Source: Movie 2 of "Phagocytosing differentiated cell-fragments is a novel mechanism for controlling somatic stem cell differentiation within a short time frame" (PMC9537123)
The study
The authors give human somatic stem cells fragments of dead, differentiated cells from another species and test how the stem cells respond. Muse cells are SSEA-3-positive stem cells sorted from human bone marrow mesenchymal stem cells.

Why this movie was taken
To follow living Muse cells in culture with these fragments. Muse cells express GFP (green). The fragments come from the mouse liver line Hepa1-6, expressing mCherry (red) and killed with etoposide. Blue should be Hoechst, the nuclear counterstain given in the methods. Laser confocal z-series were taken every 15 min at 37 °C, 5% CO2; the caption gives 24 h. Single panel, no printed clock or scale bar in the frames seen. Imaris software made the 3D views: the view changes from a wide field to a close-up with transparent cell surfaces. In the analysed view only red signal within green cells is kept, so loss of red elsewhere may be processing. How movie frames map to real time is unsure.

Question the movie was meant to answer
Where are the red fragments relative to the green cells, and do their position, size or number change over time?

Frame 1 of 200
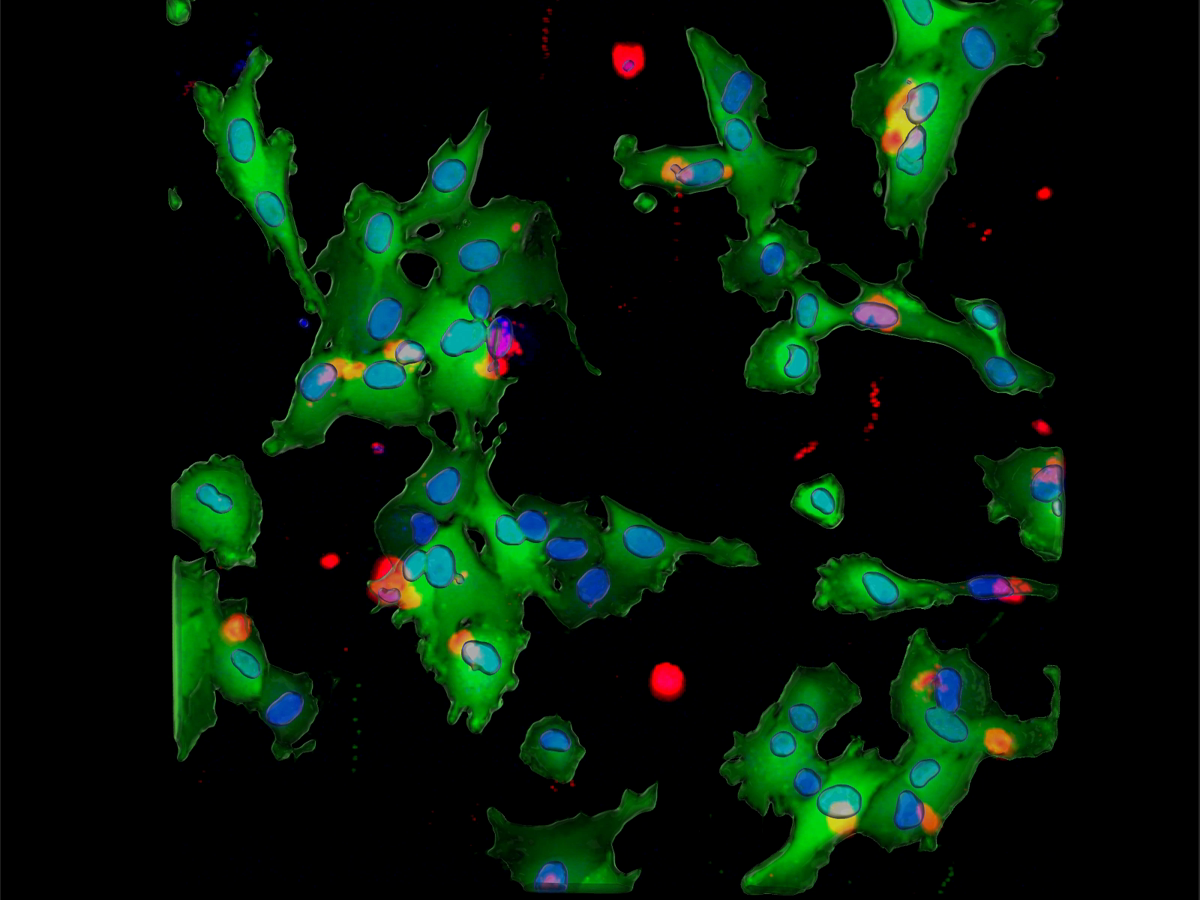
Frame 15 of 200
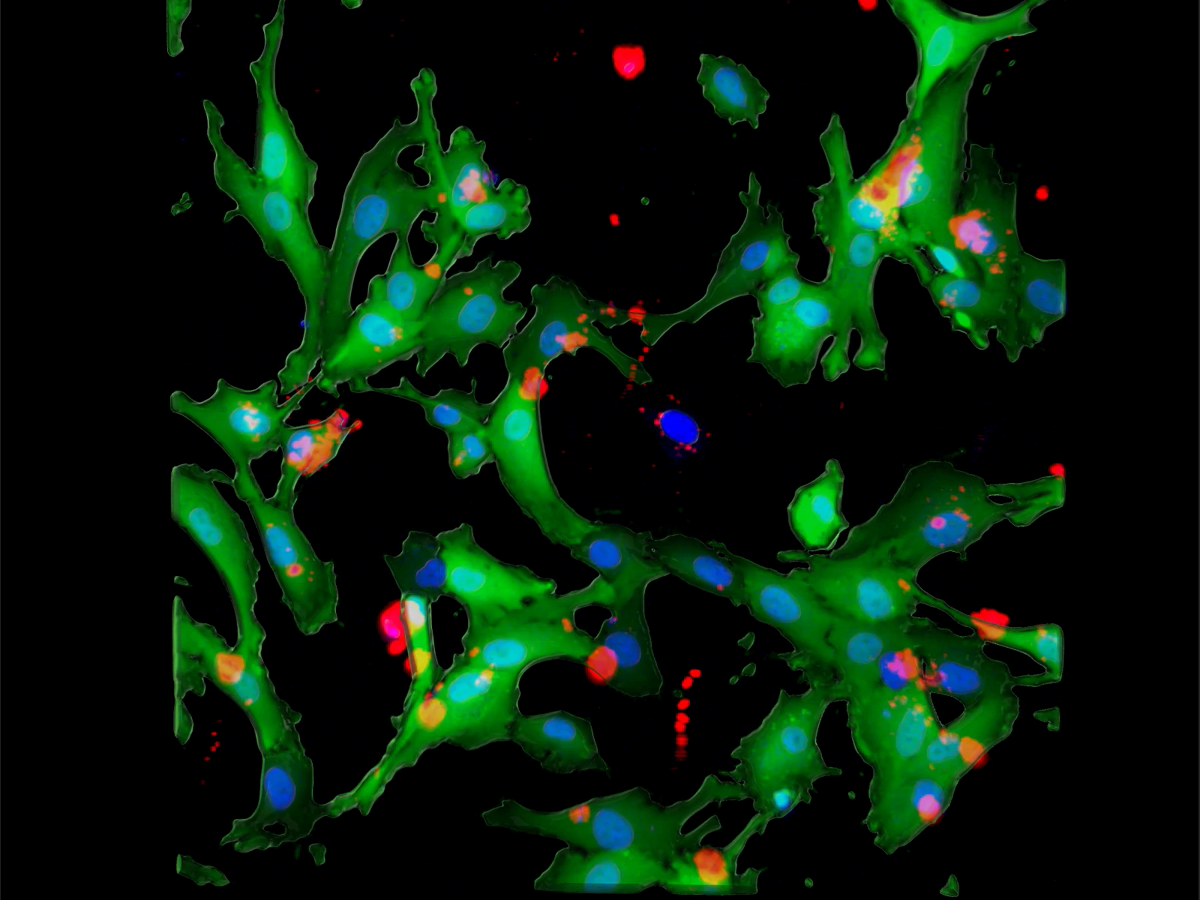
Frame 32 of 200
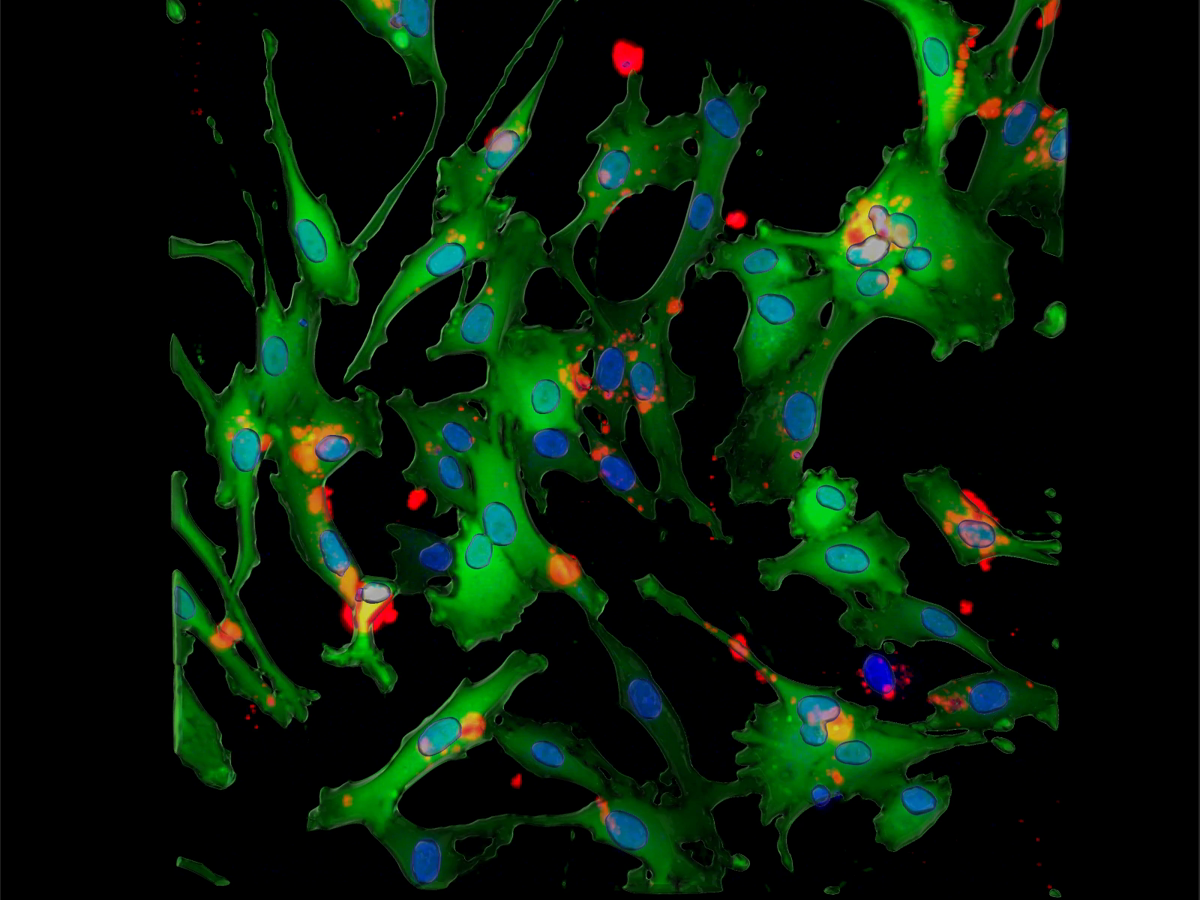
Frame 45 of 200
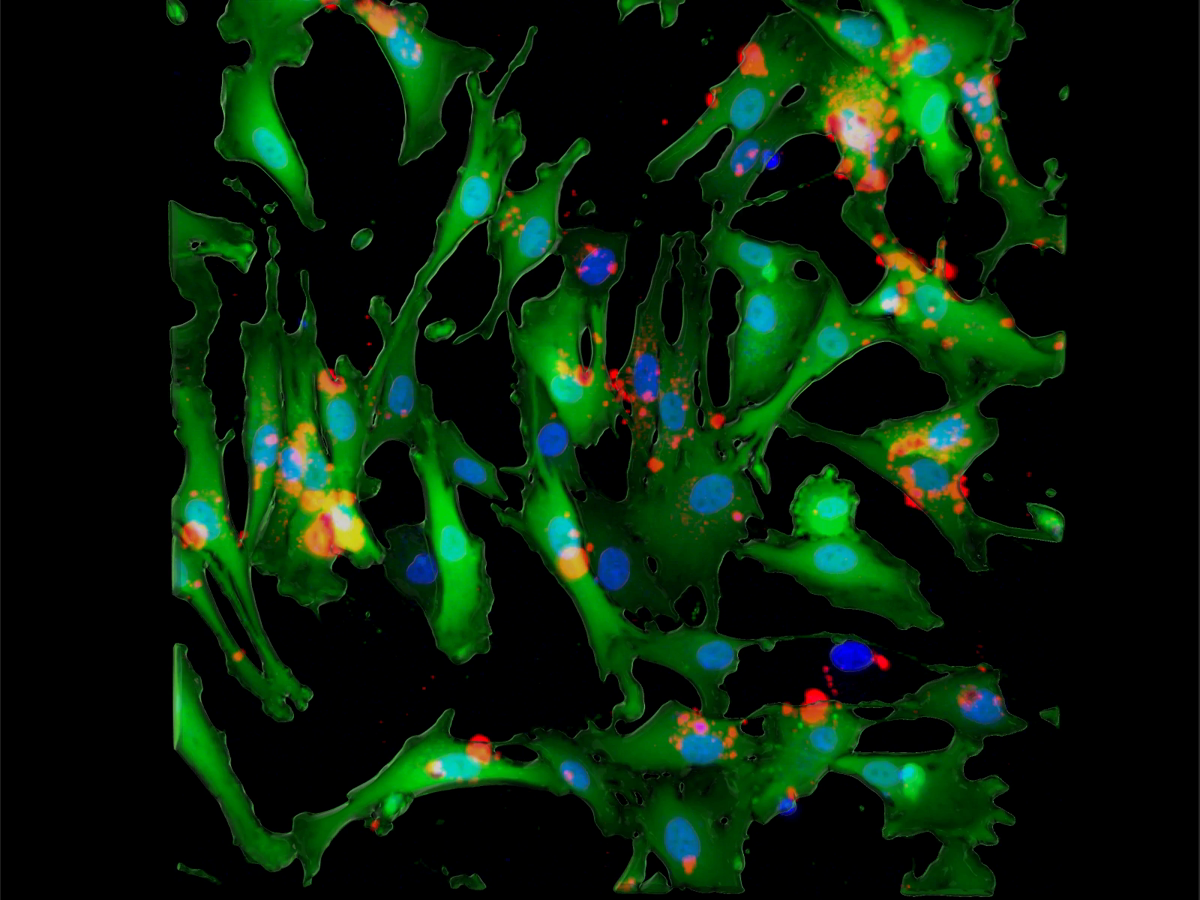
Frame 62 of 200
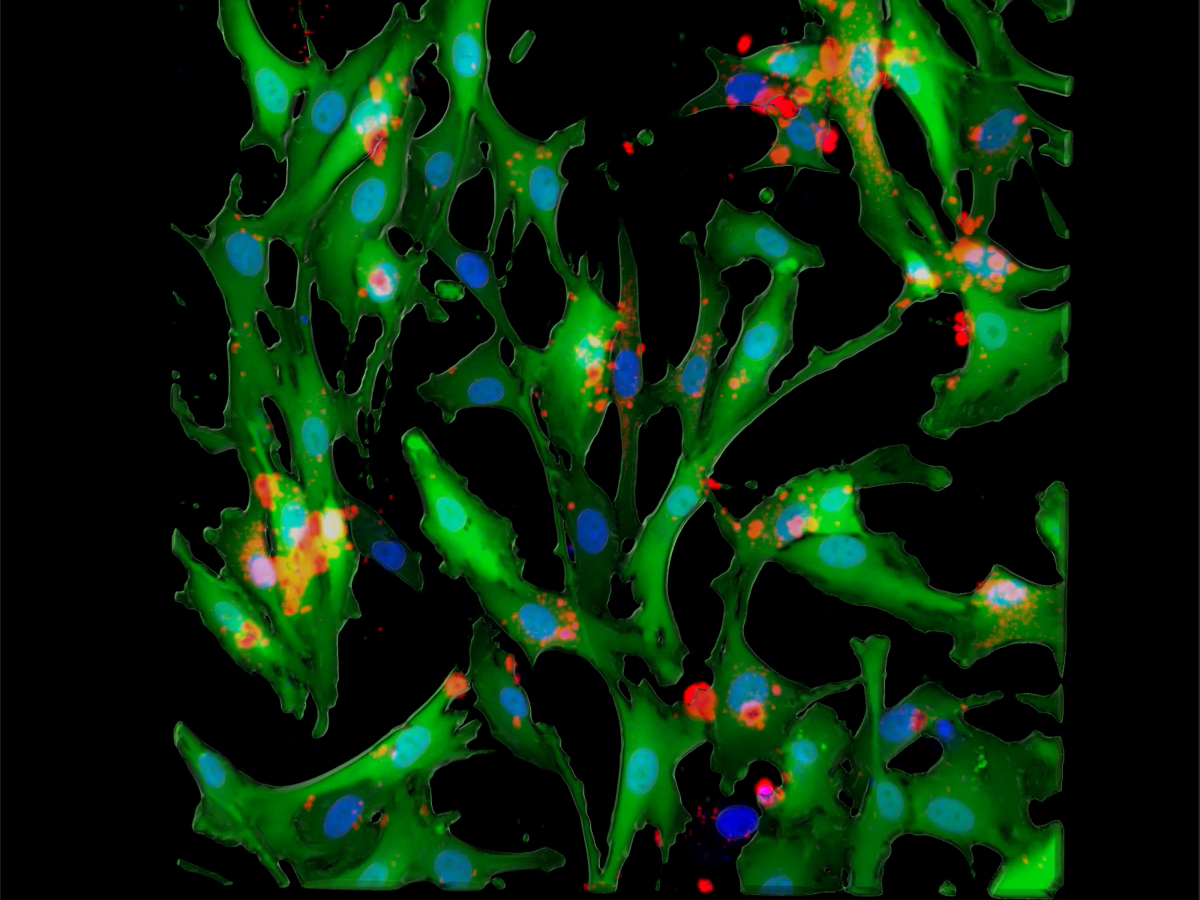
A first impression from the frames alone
Muse cells keep fine cargo but repeatedly release large debris. Seen: the round fragment is covered, dragged and released by several cells and ends compact and nearly full-sized. Elsewhere cells crawl away with fine puncta while coarse lumps stay behind. Inference: binding and engulfment may be separate steps with a size or stiffness limit, so large corpses are held but taken up only after breaking. Large blocks inside a neighbour's process in the close-ups could contradict a strict limit, although z-stretching exaggerates them.

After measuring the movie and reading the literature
Stem cells carry a dead cell, partly re-exposed
One whole-cell-sized dead fragment was carried by several Muse cells in turn and partly uncovered again, as happened in 8 of 25 tracks of large red lumps, but the movie does not show that these cells keep small pieces and drop big ones.

What cannot be known comes first. The movie is a projection, so it cannot say whether a fragment is inside a cell, in a cup or merely beneath it. The stain that would decide this was not used.

The first reader saw a large round fragment passed between human Muse cells and proposed that these cells keep fine cargo and drop coarse debris.

The carrying is real, in one ball. It begins free, about 33 px or roughly 16 µm across. A dim cell takes it at frame 9 and a bright cell at frame 19. At frame 29 only 29% of it is covered; it is then covered again, enters a crowded group, and is last carried by a dim cell. A stricter tracker breaks this path into pieces, so identity in the crowd is less sure. It does not clearly shrink. It does not end bare either: 58% is still covered at frame 101.

It is not alone. Of 25 tracks of large red lumps, 8 show a checked fall from full cover to under 60%, this ball among them. In the crops all 8 stayed at a cell edge or in a gap between cells. So partial re-exposure is common; complete abandonment was not seen in those events.

The size rule is not supported. Late in the movie large pieces are bare less often than small ones (about 1% against 6-8%), and 8 of the 25 large tracks never fall below 80% cover. A step-by-step rate was equal for small and large pieces but misses fast moves, so it decides nothing, and I made no matched long-track count for small pieces. Many lumps that look abandoned lie in faint cells. A limit above a few micrometres remains possible: the electron micrographs in Fig 7K show enclosed fragments of about that size.

The likeliest reading is incomplete or contested holding by moving cells. That is inference. In the annexin V movie the same count gave 0 of 11, although one lump seen by eye does pass to a neighbour, so I draw no treatment effect.

The paper reports release of unfragmented fragments only for annexin V, in the text read (Fig 6C), and stresses break-up in the untreated movie (Fig 1N). What is added is serial carrying of one corpse and partial re-exposure without annexin V. Comparable behaviour is known: Müller glia wrestle for and pass on dying cells, and macrophages pop off or nibble soft targets. Serial biting is possible but weakly supported.

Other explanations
1. Size or stiffness limit (the reader's). For: the ball stays whole; 8 of 25 large tracks are re-exposed; the phagosome in Fig 7K is only some micrometres across by its scale bar, so a limit above that size is not excluded. Against: bare fraction falls with size; 8 of 25 large tracks never drop below 0.8 cover. The matched test for small pieces was not made and stiffness was not measured. Probability 0.12.

2. Full engulfment then expulsion. For: long spells of cover 1.00; concave nucleus; the paper describes release in Movie 6. Against: central GFP hole and edges crossing the ball. Cannot be tested in projection. Probability 0.15.

3. Passive overlap, the cell crawling over or under a loose corpse. For: projection only; most exposures are at cell edges. Against: the ball moves tens of pixels with its carriers and is ringed by cytoplasm. Probability 0.11.

4. Identity swap between balls. Weakest at frames 66-79; the stricter tracker does split it. Probability 0.02 for the whole ball story.

5. Dim-GFP hosts looking empty at normal display. Explains many 'abandoned' lumps, not the ball.

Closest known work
Nearest: PMC9537123 (source, opened in passages). Same cells and cargo; reports release of unfragmented large DDCs, but under annexin V. Left as new: one corpse carried in series, and 8 of 25 large tracks partly re-exposed, without annexin V.

PMC10820749 (opened in passages): zebrafish Müller glia form cups, split cargo, wrestle for targets and pass dying cells to neighbours. Same kind of behaviour; other cell type, in vivo.

PMC8585483 (opened in passages): macrophages on soft beads pop off (about 24%), attempt partial eating (about 14%), and two cells may engage one target. Same kind of failed uptake; other cell, receptor and target, and softness was what mattered.

PMC10349065 (opened in passages): bone-marrow stromal cells, human included, engulf dead cells; no release or transfer found in the passages read.

PMC4634337 (search abstract only): large, but not small, targets need PI3K for engulfment.

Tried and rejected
A stricter green cutoff misread dim cells as empty; redone in a check. Nuclear solidity as a dent measure: the nuclear mask broke in several frames. Diameter during cover as shrinkage: overlap clips the mask. Step-wise exposure rate by size: misses fast moves. One of 9 automatic re-exposures was a linking error. My earlier statement that the lower-left and upper balls simply stay with their cells is withdrawn: the upper ball is one of the 8 re-exposed tracks (0.57 at frame 43) and the lower-left ball looks partly bare at frames 44-47. The 8/25 versus 0/11 difference between Movies 2 and 6 is not claimed as an effect: one movie each, tracks are not independent, different cell density and fragment texture, and the tracker misses a by-eye case in Movie 6. Frames after 103 not used: only red within green is kept.

